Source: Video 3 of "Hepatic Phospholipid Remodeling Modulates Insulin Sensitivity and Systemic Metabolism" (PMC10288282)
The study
The authors delete Lpcat3, an enzyme that remodels membrane phospholipids by adding polyunsaturated fatty acids to phosphatidylcholine, in mouse liver, and test what this does to insulin signalling and metabolism.

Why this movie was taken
It belongs to a set comparing uptake of labelled ligands in control and liver-knockout (LKO) hepatocytes; transferrin is the comparison ligand for insulin. Primary hepatocytes from chow-fed LKO mice, on collagen-coated coverslips, were given Alexa568-transferrin (10 µg/mL) and imaged immediately by TIRF microscopy (100× objective, 561 nm laser), which lights only the cell surface touching the coverslip. Individual labelled molecules appear as diffraction-limited spots. Single panel; the colours appear to be a false-colour intensity scale, dark purple to yellow. The printed clock runs from 0 to 199 s. There is a scale bar; its length is not stated.

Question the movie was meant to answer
What happens over time to labelled transferrin at the surface of hepatocytes lacking Lpcat3?

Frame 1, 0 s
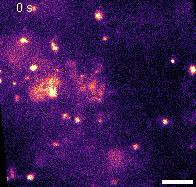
Transferrin carries iron in the blood, and hepatocytes take it up through transferrin receptors, which bind two iron-loaded ligands per receptor dimer. In other cells, receptors gather in clathrin-coated pits, usually within tens of seconds to a couple of minutes, and dynamin cuts the pits free. The iron is released in acidified endosomes, and the receptor returns to the surface with iron-free transferrin. This happens constitutively, without the ligand-triggered signalling that accompanies insulin receptor uptake, so transferrin can test whether losing Lpcat3, and with it polyunsaturated phosphatidylcholine, alters clathrin uptake in general. Internalised ligand should dim or vanish as it leaves the thin TIRF layer, although bleaching or unbinding would look the same.

At the start, labelled transferrin is already at the basal surface, as roughly fifteen to twenty scattered compact spots of unequal brightness. The brightest are probably several ligands clustered in pits or near-surface endosomes, though some could be stuck to the collagen. A broad, grainy patch with an intense core, and fainter blurred patches nearby, are too large for single pits; they may be ligand trapped beneath the cell, endosomes lying deeper, or autofluorescence. One still frame cannot show which spots are being internalised.

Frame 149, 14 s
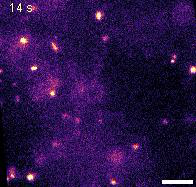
Labelled transferrin is being lost from some sites at the basal surface while it holds or accumulates at others, so individual sites are behaving differently. An isolated spot on the sparse side holds for about 3 s, then loses roughly 70% of its signal by 10 s; one of the central pair halves by about 6 s and the other by about 10 s. Their ligand may be leaving the TIRF layer in endocytic vesicles, but bleaching or unbinding would also fit, and a faint residue remains at each site. Several bright spots barely fade, as expected for stable clusters or ligand stuck to collagen, although saturation could hide some dimming.

Ligand also arrives: a spot near the lower edge nearly triples, and a second spot grows steadily from almost nothing beside the small spot near the right margin. Steady growth in place is what ligand gathering in a forming pit should look like, though an endosome nearing the membrane would also fit. The broad patch halves within about 8 s while the haze beside it barely changes, so uniform bleaching cannot explain it; fast-bleaching autofluorescence, loose trapped ligand or endosomes moving deeper could. Its core persists as a compact spot. Without control cells, none of this can be attributed to Lpcat3 loss.

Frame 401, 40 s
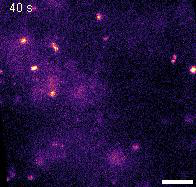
Transferrin is now leaving the basal surface faster than it visibly arrives, with each site on its own schedule. The lower-edge spot that had been gaining ligand fades almost completely between 14 and 27 s, and the central pair is nearly gone by 23 s. The bright spot near the lower-left corner drains from about 20 s, pauses, then halves abruptly at about 38 s. The spot beside the lower-right patch holds to 28 s and then halves within a second, and the uppermost spot loses half its signal between 19 and 22 s and roughly plateaus. Other bright sites hold steady meanwhile, so these are separate local losses, not a change of focus. Abrupt losses in place are expected when a packet of ligand is carried inward, but bleaching or unbinding of a few labelled molecules would look alike.

Replenishment is limited but real: the newer member of the pair near the right margin keeps gaining ligand to about 27 s, then loses half by 33-36 s. That rise and fall resembles a pit loading and partly emptying.

The diffuse patches change little after about 18 s, suggesting a different pool, perhaps deeper and more weakly excited.

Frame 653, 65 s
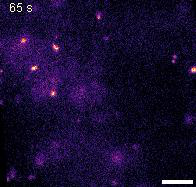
The surviving transferrin sites now separate into a steady set and a set that keeps draining, and overall loss is slower than before. The upper-left spot, bright until about 35 s, has been declining continuously and loses about a third more of its signal by 65 s; the right-margin spot falls by a similar share from about 45 s. The spot beside the lower-right patch dims to a trace by 65 s, mostly after 48 s. None of these moves sideways. Such gradual loss over more than 10 s fits progressive bleaching or piecemeal unbinding at least as well as a single pit pinching off, which would usually remove its cargo within seconds. The lower-left corner spot, already weak by 40 s, now changes little.

The elongated spot and the two crowded-side spots below it stay bright. They are probably long-lived clathrin clusters, docked endosomes or ligand stuck to collagen; coated plaques in other cells last about 4-5 minutes on average, against about 1 minute for pits (PMC2731173).

The diffuse haze also declines slowly in place, supporting a shared bleaching component. One soft glow near the right margin instead strengthens between 54 and 70 s, perhaps an endosome coming nearer the surface.

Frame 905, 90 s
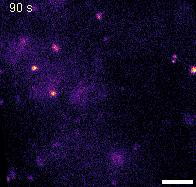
Two of the transferrin sites that had seemed long-lived lose much of their signal, but in different ways. The upper-left spot completes the continuous decline it began at about 35 s, sinking into a diffuse glow by 77 s, as progressive bleaching or piecemeal unbinding would produce. The neighbouring spot, elongated as if it held two adjacent clusters, holds to about 70 s, loses about 40% by 76-77 s, then plateaus as a softer spot. That faster partial loss could be one of two adjacent carriers leaving, although bleaching of a few dyes would look the same. The spot below them stays bright and the lower crowded-side spot mostly flickers, so these are not whole-field changes.

The right-margin spot and the small pair beside it behave differently again: they dim together from about 77 s to 86 s and brighten together by 90 s, the right-margin spot recovering nearly completely. Ligand that had been internalised would not be expected back at the same places within seconds, so a small shift in the height of the membrane there, or in local illumination or focus, is likelier. Dimming alone is therefore not proof of uptake.

No lasting new cluster appears, so visible replenishment remains very limited.

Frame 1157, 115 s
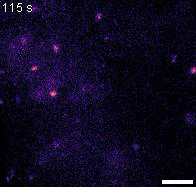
The longest-lasting transferrin sites are now losing signal too, in separate abrupt parts. The brightest crowded-side spot holds to about 97 s, loses some 40% within a second, holds again, and drops once more at 101 s. The right-margin spot falls by about a quarter between 94 and 96 s, pauses, then falls further between 102 and 107 s. Neither moves, and the lower crowded-side spot flickers but keeps most of its signal, so a whole-field focus or laser change is unlikely.

A single pit pinching off should remove nearly all its cargo. Sudden partial losses separated by pauses fit carriers leaving a larger clathrin cluster one at a time, or bleaching or release of a few brightly labelled molecules in single steps. Ligand stuck to collagen could also bleach this way, so persistence alone does not show stalled uptake.

The broad lower-right patch loses about a third of its signal at 94-95 s while the haze elsewhere barely changes. Bleaching would not drop so broad an object so suddenly; a near-surface endosome or other labelled compartment may have moved deeper. The small pair near the right margin fades to a trace by about 103 s. No lasting new cluster forms.

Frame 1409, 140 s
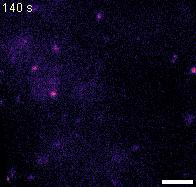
Transferrin loss at the basal surface has slowed to a trickle, with the few remaining bright sites losing ligand signal in place rather than being replaced. The lower crowded-side spot keeps most of its signal to about 130 s, then declines, reaching about 70% of that level by 138-140 s. The spot above it and the softer remnant above that fade gradually, while the right-margin spot changes little.

Slow decline at fixed positions over tens of seconds fits bleaching or gradual unbinding from long-lived clusters, or from ligand stuck to collagen, better than pits pinching off one by one. Most of the haze also thins without moving, but the soft glow left at the upper-left site and the one near the right margin hold their signal. Those two pools are probably deeper and more weakly excited, or are being resupplied with ligand; a stable source of autofluorescence is also possible.

Arrivals are few. A bright point on the sparse side shows for less than a second at 119 s, as a molecule binding and leaving would, and a very faint point emerges above the crowded-side group from about 130 s. Perhaps few receptors are returning to this surface, or ligand reaches poorly beneath the cell; the movie cannot separate these, or link either to Lpcat3 loss.

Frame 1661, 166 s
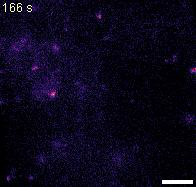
The basal surface is close to a steady residue: ligand remains at the same few sites, with little further net loss. The lower crowded-side spot stays at the reduced level it reached at 140 s, flickering up slightly at 150-153 s without recovering its earlier brightness, so that drop was a lasting loss. Part of a cluster may have left there, or some of its dyes bleached. The spots above it and the right-margin spot weaken only slightly, without moving, which again fits slow bleaching or unbinding. The soft glows at the upper-left site and near the right margin do not fade at all, as expected of a deeper or resupplied pool.

One site is gaining ligand. The faint point above the crowded-side group, barely detectable at 140 s, strengthens at a fixed position through 150-166 s, with flicker. Slow build-up at one place over tens of seconds is what receptors gathering ligand into a clathrin-coated pit would produce, although an endosome settling against the membrane, or repeated binding at one spot, would also fit. Elsewhere on the sparse side, faint points blink on and off at a few places and none matures. Recruitment is therefore rare here but has not stopped.

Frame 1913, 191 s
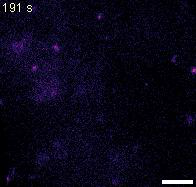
A new transferrin cluster completes what looks like the clearest loading-and-departure cycle of the movie. The point that has been growing above the crowded-side group since about 130 s reaches its brightest at 172-174 s, stays at the same place until 183 s, and then vanishes within half a second, leaving nothing behind. A visible life of about 50 s, with slow build-up and abrupt loss, is close to the 62-64 s mean lifetime of clathrin-coated pits in other cells (PMC2731173), so it is a good candidate for a pit that loaded and pinched off. Because only ligand is labelled and the point is faint, bleaching or release of its last few molecules could also end it.

The lowest crowded-side site loses about a third of its signal in one step at 168-169 s, then drains to a weak, flickering core by 191 s. The step could be a packet of ligand leaving or a few dyes bleaching; the slow drain fits bleaching or unbinding better. The spots above it and the right-margin spot persist with little change.

Another faint point on the sparse side recurs at the same place, suggesting blinking or repeated binding. Arrivals thus still occur, but without replacing the lost clusters.

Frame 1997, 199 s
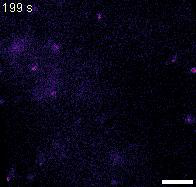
Transferrin at the basal surface stays at a weak, nearly steady residue, with flicker but no clear net loss or lasting recruitment. The lowest crowded-side site keeps a faint compact core, and the other crowded-side spots, the uppermost spot and the right-margin spot also hold their positions. The soft glows at the upper-left site and near the right margin are as strong as they were a minute earlier, so they belong to a pool that neither bleaches nor drains visibly, perhaps ligand in endosomes just below the surface.

Over the whole movie, most initial clusters faded in place on separate schedules, and few new ones formed. Sudden losses, early and late, could include endocytosis, and the point that grew for about 50 s before vanishing at 184 s is the best candidate for a complete pit; gradual declines fit bleaching or unbinding better. Persistent sites may be long-lived clathrin structures, near-surface endosomes or ligand stuck to collagen. Transferrin uptake may therefore continue without Lpcat3, but this movie alone cannot prove it or show whether its rate differs from control cells.

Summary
Transferrin receptors normally carry iron-loaded transferrin into cells through clathrin-coated pits, then return to the surface, so surface signal reflects a balance of arrival and departure. In these Lpcat3-deficient hepatocytes, labelled transferrin was already clustered at the basal surface at 0 s, and loss dominated afterwards. An isolated site lost about 70% of its signal by 10 s, and others emptied by 23-27 s. Other sites lost signal in sudden parts, such as the spot beside the lower-right patch at 28 s and an upper crowded-side spot at 97 and 101 s, or declined smoothly, such as the upper-left spot from about 35 to 77 s. By about 140-166 s loss had slowed, and a weak residue at fixed sites remained at 199 s. Arrivals were few: some sites gained ligand in the first 10-27 s and then faded, and one faint cluster grew from about 130 s and vanished abruptly at 184 s. A soft glow near the right margin was there from the start and kept its signal to the end. Abrupt losses may include endocytosis; gradual decline fits bleaching or unbinding better. Neither clathrin nor internalised ligand was observed directly.

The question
The movie answers this partly. Labelled transferrin at the surface of these Lpcat3-deficient hepatocytes decreases over time, fastest in the first 40 s, leaving a few dim, immobile sites. This is compatible with continued transferrin uptake, but bleaching, unbinding and ligand stuck to collagen remain possible, and most of the diffuse haze also faded. In the study's companion movie of control cells, compact transferrin sites also dim in place, more slowly at first (about 80% of their starting signal left at 40 s, against roughly 40-60% here) but to a similar level by 140 s. With one movie each, saturated spots and an early difference that depends on which spots are counted, this does not show that uptake is faster or slower without Lpcat3. There is no bleaching control here.

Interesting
1. One site above the crowded-side group gains ligand from about 130 s, peaks at 172-174 s and vanishes within half a second at 184 s. This resembles a pit loading and pinching off, and its roughly 50 s life is close to that of pits in other cells (PMC2731173). Confidence is high that it is real, moderate for the cause. Dual-colour TIRF with clathrin and dynamin, and dynamin inhibition, would test it.

2. Long-lived sites lose ligand in sudden parts, and the broad lower-right patch loses a third of its signal at 94-95 s while other haze holds. Carriers may leave larger clathrin clusters one at a time and a labelled compartment may move deeper, or, for the compact sites, a few dyes may bleach. The steps are clear, their cause uncertain. Different laser doses, fixed cells and a membrane marker would separate these.

3. The soft glow at the upper-left site and the one near the right margin do not fade over the last 80 s while most sites do. They may be internalised ligand in deeper, weakly excited or resupplied endosomes, or stable autofluorescence. Confidence in the cause is low. Unlabelled cells, acid washing, and confocal imaging with early and recycling endosome markers (EEA1, Rab11) would test this.

